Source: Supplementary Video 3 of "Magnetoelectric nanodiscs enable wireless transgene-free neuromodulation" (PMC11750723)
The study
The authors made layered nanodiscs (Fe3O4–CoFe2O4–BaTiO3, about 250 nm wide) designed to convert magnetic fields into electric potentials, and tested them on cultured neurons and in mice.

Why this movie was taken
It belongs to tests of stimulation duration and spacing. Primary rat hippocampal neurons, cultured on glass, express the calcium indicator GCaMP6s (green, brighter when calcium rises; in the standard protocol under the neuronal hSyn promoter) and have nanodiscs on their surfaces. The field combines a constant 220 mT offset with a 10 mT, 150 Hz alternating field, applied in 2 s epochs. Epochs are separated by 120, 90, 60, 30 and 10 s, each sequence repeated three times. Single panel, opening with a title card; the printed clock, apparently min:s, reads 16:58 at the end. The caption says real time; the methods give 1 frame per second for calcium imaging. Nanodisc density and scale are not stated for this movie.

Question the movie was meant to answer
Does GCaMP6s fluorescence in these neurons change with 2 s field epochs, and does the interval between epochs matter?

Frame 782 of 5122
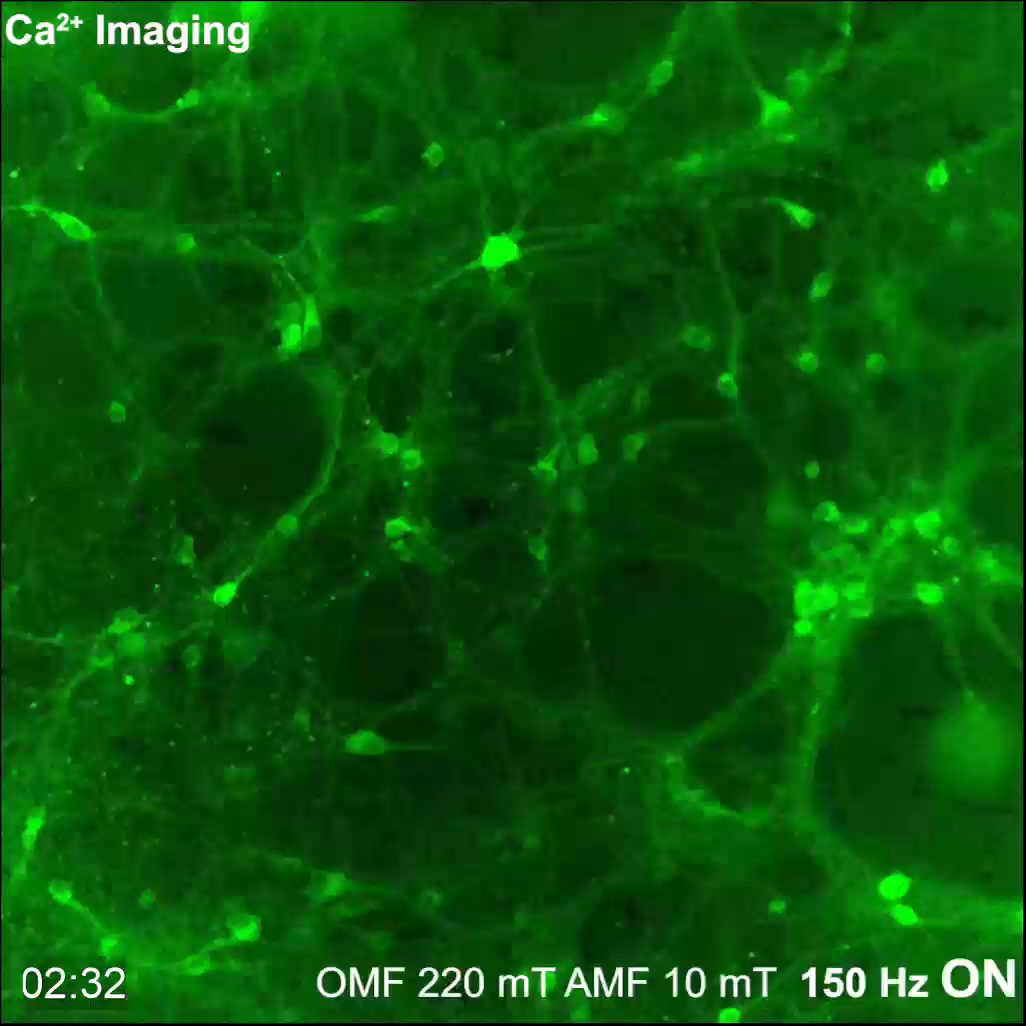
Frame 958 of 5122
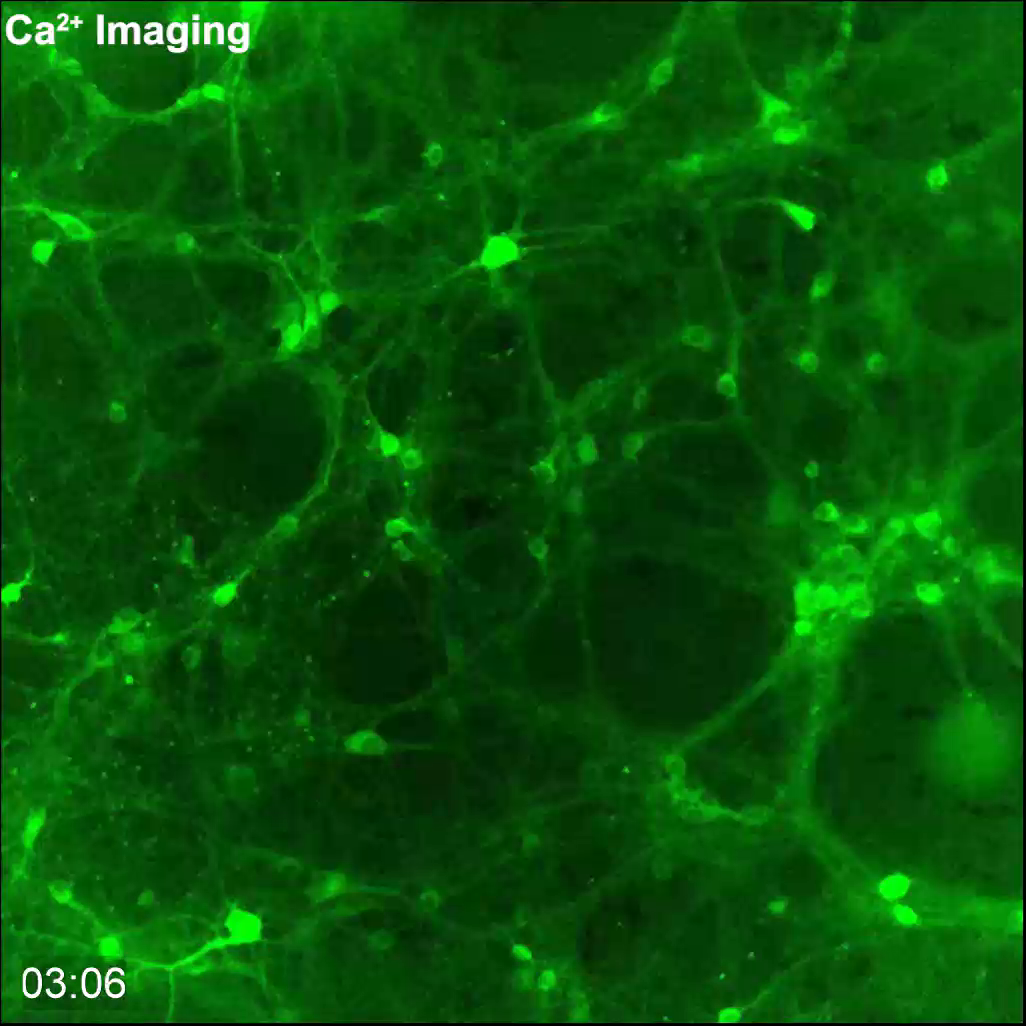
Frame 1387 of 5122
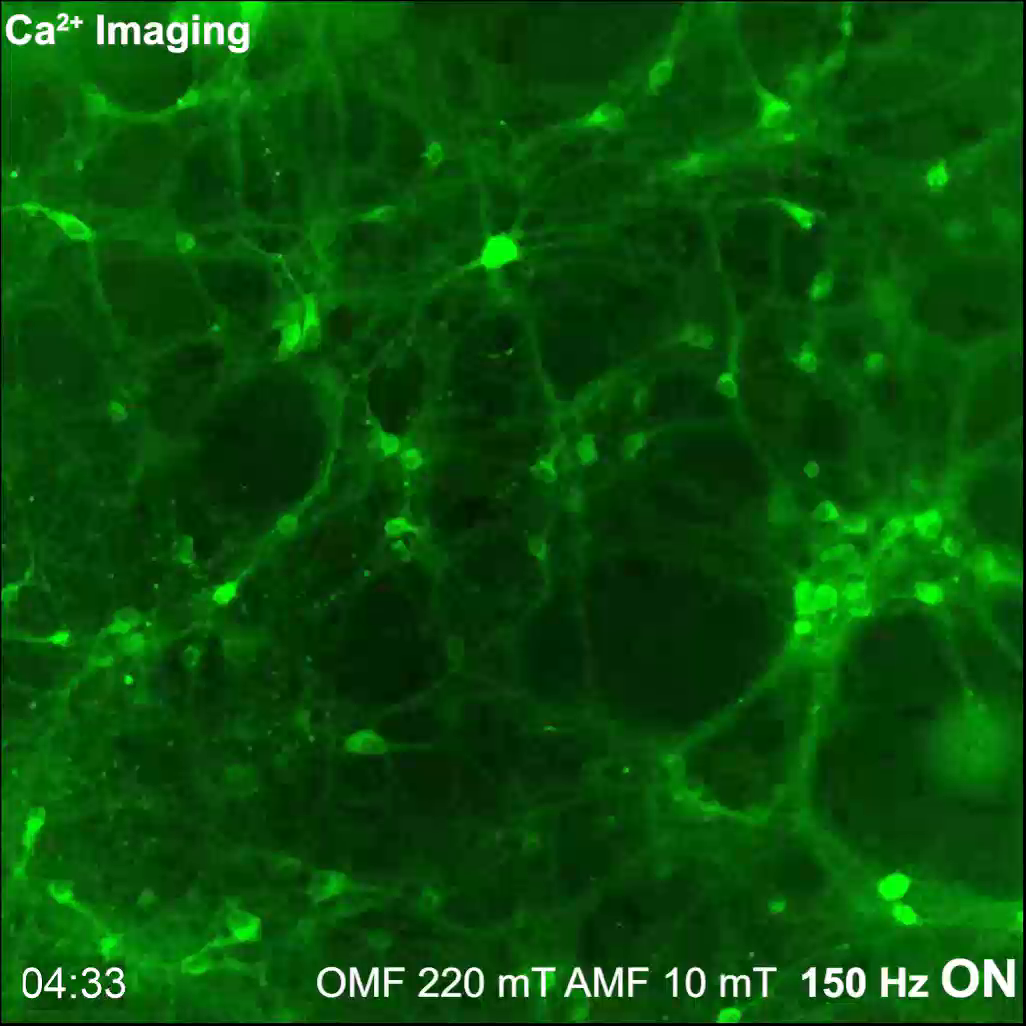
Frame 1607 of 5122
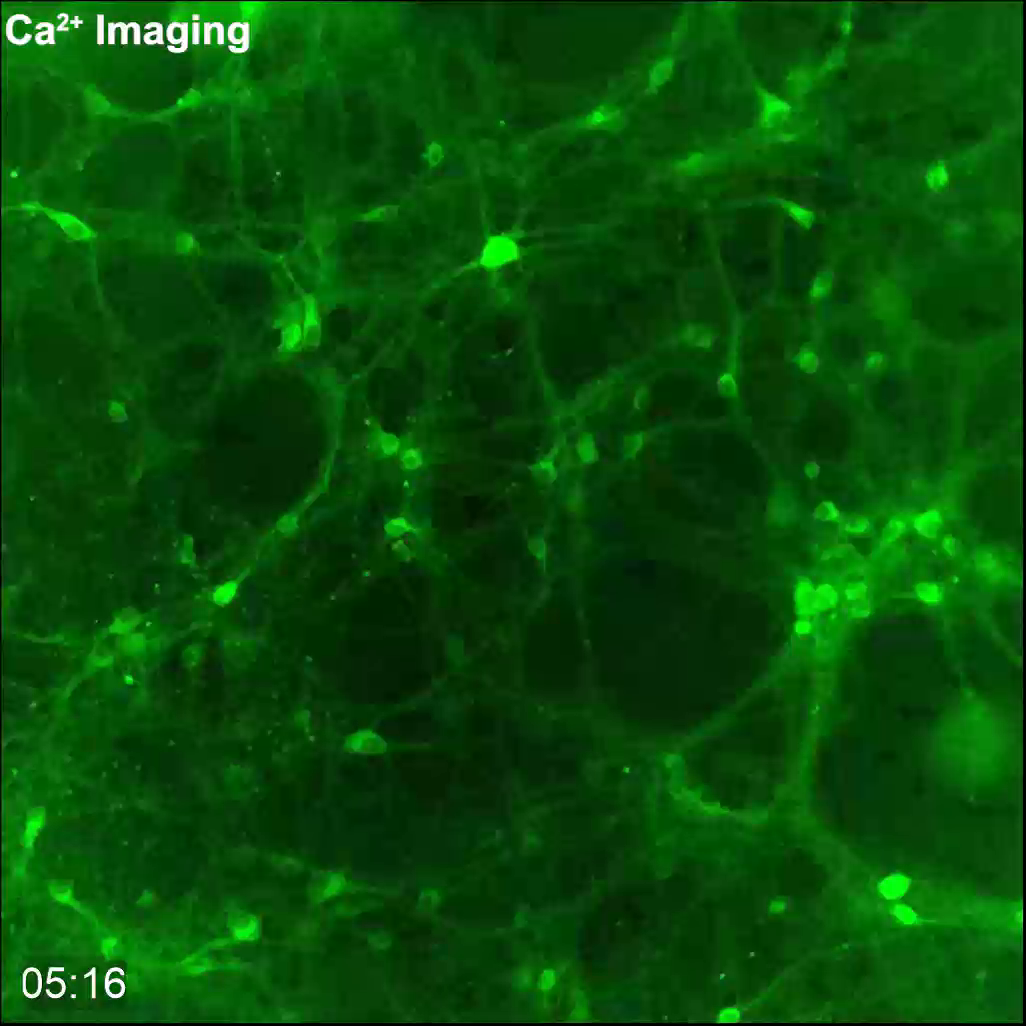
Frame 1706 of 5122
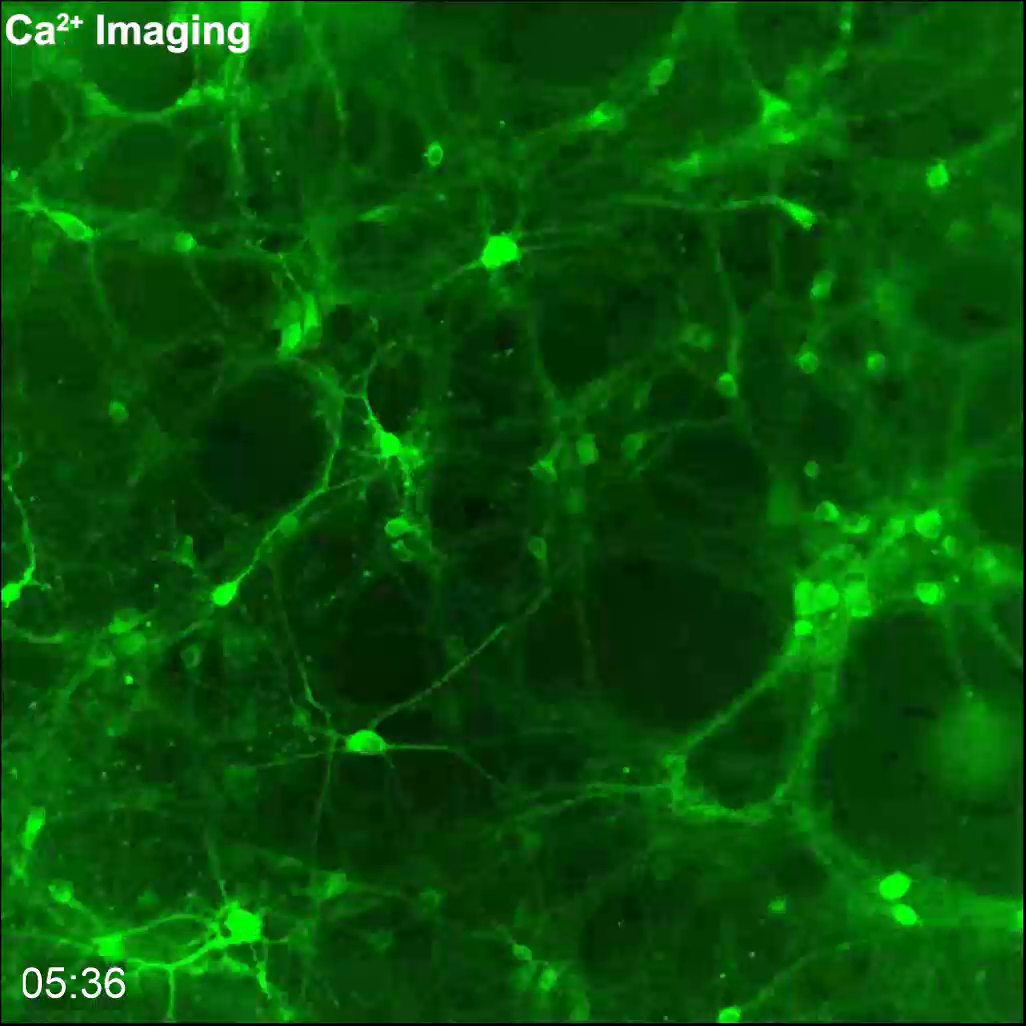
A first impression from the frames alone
Non-core neurons tend to fire alone about 9-18 s after a core burst. Seen in the recorded times: core burst 01:42 then paired-soma neuron at 01:53 (11 s); 05:20 then the thin-dendrite and elongated neurons at 05:30 (10 s); 06:32 then elongated and corner neurons at 06:50-06:51 (18 s); small burst 06:57 then thin-dendrite neuron near 07:15 (18 s); 13:18 then corner neuron at 13:27 (9 s); 15:57 then thin-dendrite and corner neurons at 16:06 (9 s). The diagonal thin dendrite is also faintly visible at 00:39, 7 s after the first burst. Inference: these cells may be suppressed during core bursts and rebound as inhibition or afterhyperpolarisation wanes. It gives a field-free explanation for 16:06, which the notes left as a possible field response. The pattern was found after the fact, and core bursts are frequent, so chance must be tested.

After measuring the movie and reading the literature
A few neurons light up between network bursts
In this one nerve-cell culture three neurons stay almost dark through all 32 bursts of their neighbours and light up alone at other times; whether they favour the 10 seconds or so after a burst cannot be settled from about ten events.

The decisive tests of the timing claim are weak or negative. Without the one listed neuron that does join bursts, 5 of 9 solo times fall 9-18 s after a burst, where 29% of observable time lies (p about 0.09, by hand); with every locally firing cell it is 6 of 16 (p=0.31). Inhibition, the proposed cause, cannot be tested in a calcium movie.

This culture bursts as a network: 32 core bursts in 17 minutes, typically 22 s apart. Of 16 field epochs, 8 had a core onset within 2 s, against about 19% expected at random times in a slightly wider window, so some bursts may be field-driven, while many fall between epochs.

The first reader was right that certain neurons light up alone. The thin-dendrite, elongated and corner neurons fill their dendritic trees when alone, yet each passed the 20% cut in 0 of 32 core bursts; a core neuron passed in 29 of 32. The corner neuron does rise slightly at bursts, and the elongated neuron's largest rise is just below the cut, so 'nearly silent' is the safe wording. The paired-soma neuron does not belong: its dendrites light in several bursts.

The reader's list omitted solo events at 382, 438, 461 and 488 s. From burst onset, ten independent times give delays of 7 to 72 s. In favour of the claim, five cluster at 10.8-12.6 s, the rate at 9-13 s is about five times that at other delays, and, paired neuron included, 6 of 10 lie at 9-18 s (p=0.04; circular shift p=0.007 on eight times). A scan that corrects for choosing the window gives p=0.025 with fine windows but 0.11 in the earlier, coarser count. Only 6 of 32 bursts were followed by a solo event in that window. This is a hint, not a rule.

Cells absent from bursts may simply lack core input, and after-hyperpolarisation is an awkward cause in cells that hardly fired. Changing pairs co-fire, which hints at shared input. At 16:06 the field label and two neurons appear in the same sampled frame, 10.8 s after a burst; the pattern neither removes nor establishes the field as cause.

None of 4 other calcium movies clearly repeats it; one apparent repeat was caption text. The paper's Fig. 2f and Supplementary Fig. 16 show many off-epoch peaks but single out no such cells. Incomplete burst participation is known (PMC8326976). A field-free recording with interneuron labels and voltage imaging would decide.

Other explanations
1. Rebound after inhibition or after-hyperpolarisation (the reader's idea). For: three cells nearly silent in bursts, rate peak at 9-13 s. Against: after-hyperpolarisation needs the cell to have fired, and these show little or no rise; ~10 s is long for fast GABA-A rebound (established knowledge); no clear dip in contrast at bursts (medians -0.5 to +0.9), a weak test; 26/32 bursts have no follower. About 12%, untested.

2. Delayed excitation after a burst (transmitter or ion clearance, neuromodulator, glia), or a subnetwork loosely coupled to the core. For: two non-core cells co-fire at 328-330, 407-411, 434-438 and 965 s, in changing pairs. Against: variable delay, no marker. About 23%, untested.

3. Direct field response. For: at 16:06 thin and corner neurons appear in the same sampled frame as ON, absent 1.8 s earlier; a small thin-neuron rise (5.9) and a small nearby cell also fire at 488 s, 1.6 s after ON. Against: no other large solo event of these cells coincides with the 16 ONs; ON +0 to 3.6 s covers 5.7% of the movie, so one or two coincidences among ~10 events are not surprising (inference). At 16:06 burst (+10.8 s) and field (0 s) cannot be separated: about 40% field for that event. As a general cause, under 5%.

4. Imaging artefact (focus, codec, text). Excluded for the main cells: whole dendritic trees fill and decay over several samples.

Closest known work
Nearest: PMC8326976 (opened passages). Calcium imaging of cortical cultures; as interneuron content rises, median burst participation falls from 100% to 72%. Same: some neurons skip network bursts. What would be left as new: a preferred delay of solo firing after a burst in non-participants, which this movie does not establish.

PMC1857824 (opened passages): hippocampal cultures burst spontaneously with low firing between bursts. Differs: no burst-triggered test of non-participants found.

PMC10987725 (opened passages): slow post-hyperpolarisation of ~10 mV after an action-potential burst, and inhibition among GABAergic cells. Differs: epileptiform activity, in cells that take part.

PMC7864958 (abstract only): post-inhibitory rebound in neuronal cultures. PMC4446271 (abstract only): bursting shaped by synaptic depression and facilitation. Neither abstract describes solo firing ~10 s after a burst.

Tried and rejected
Raw region traces: core-burst light leaked into the non-core cells, so I replaced them with footprint-minus-surround contrast, checked on a core cell. Unfiltered solo scan: too many burst tails, rerun with exclusion around bursts. Video 1 'repeating neuron' at 40 s intervals: the ON caption. Left-edge neuron as a further post-burst cell: above the cut in 16/32 bursts; solo firing follows bursts by 86 and 27 s, plus smaller events at 10.8 s and 7.2 s. ON-locked firing as the general cause: most solo events lie 9-83 s from the last ON. Literature searches and follow-up reading found no direct match. Not possible: voltage or pharmacology on these cells, a field-free control, per-frame timing (every 9th frame only).

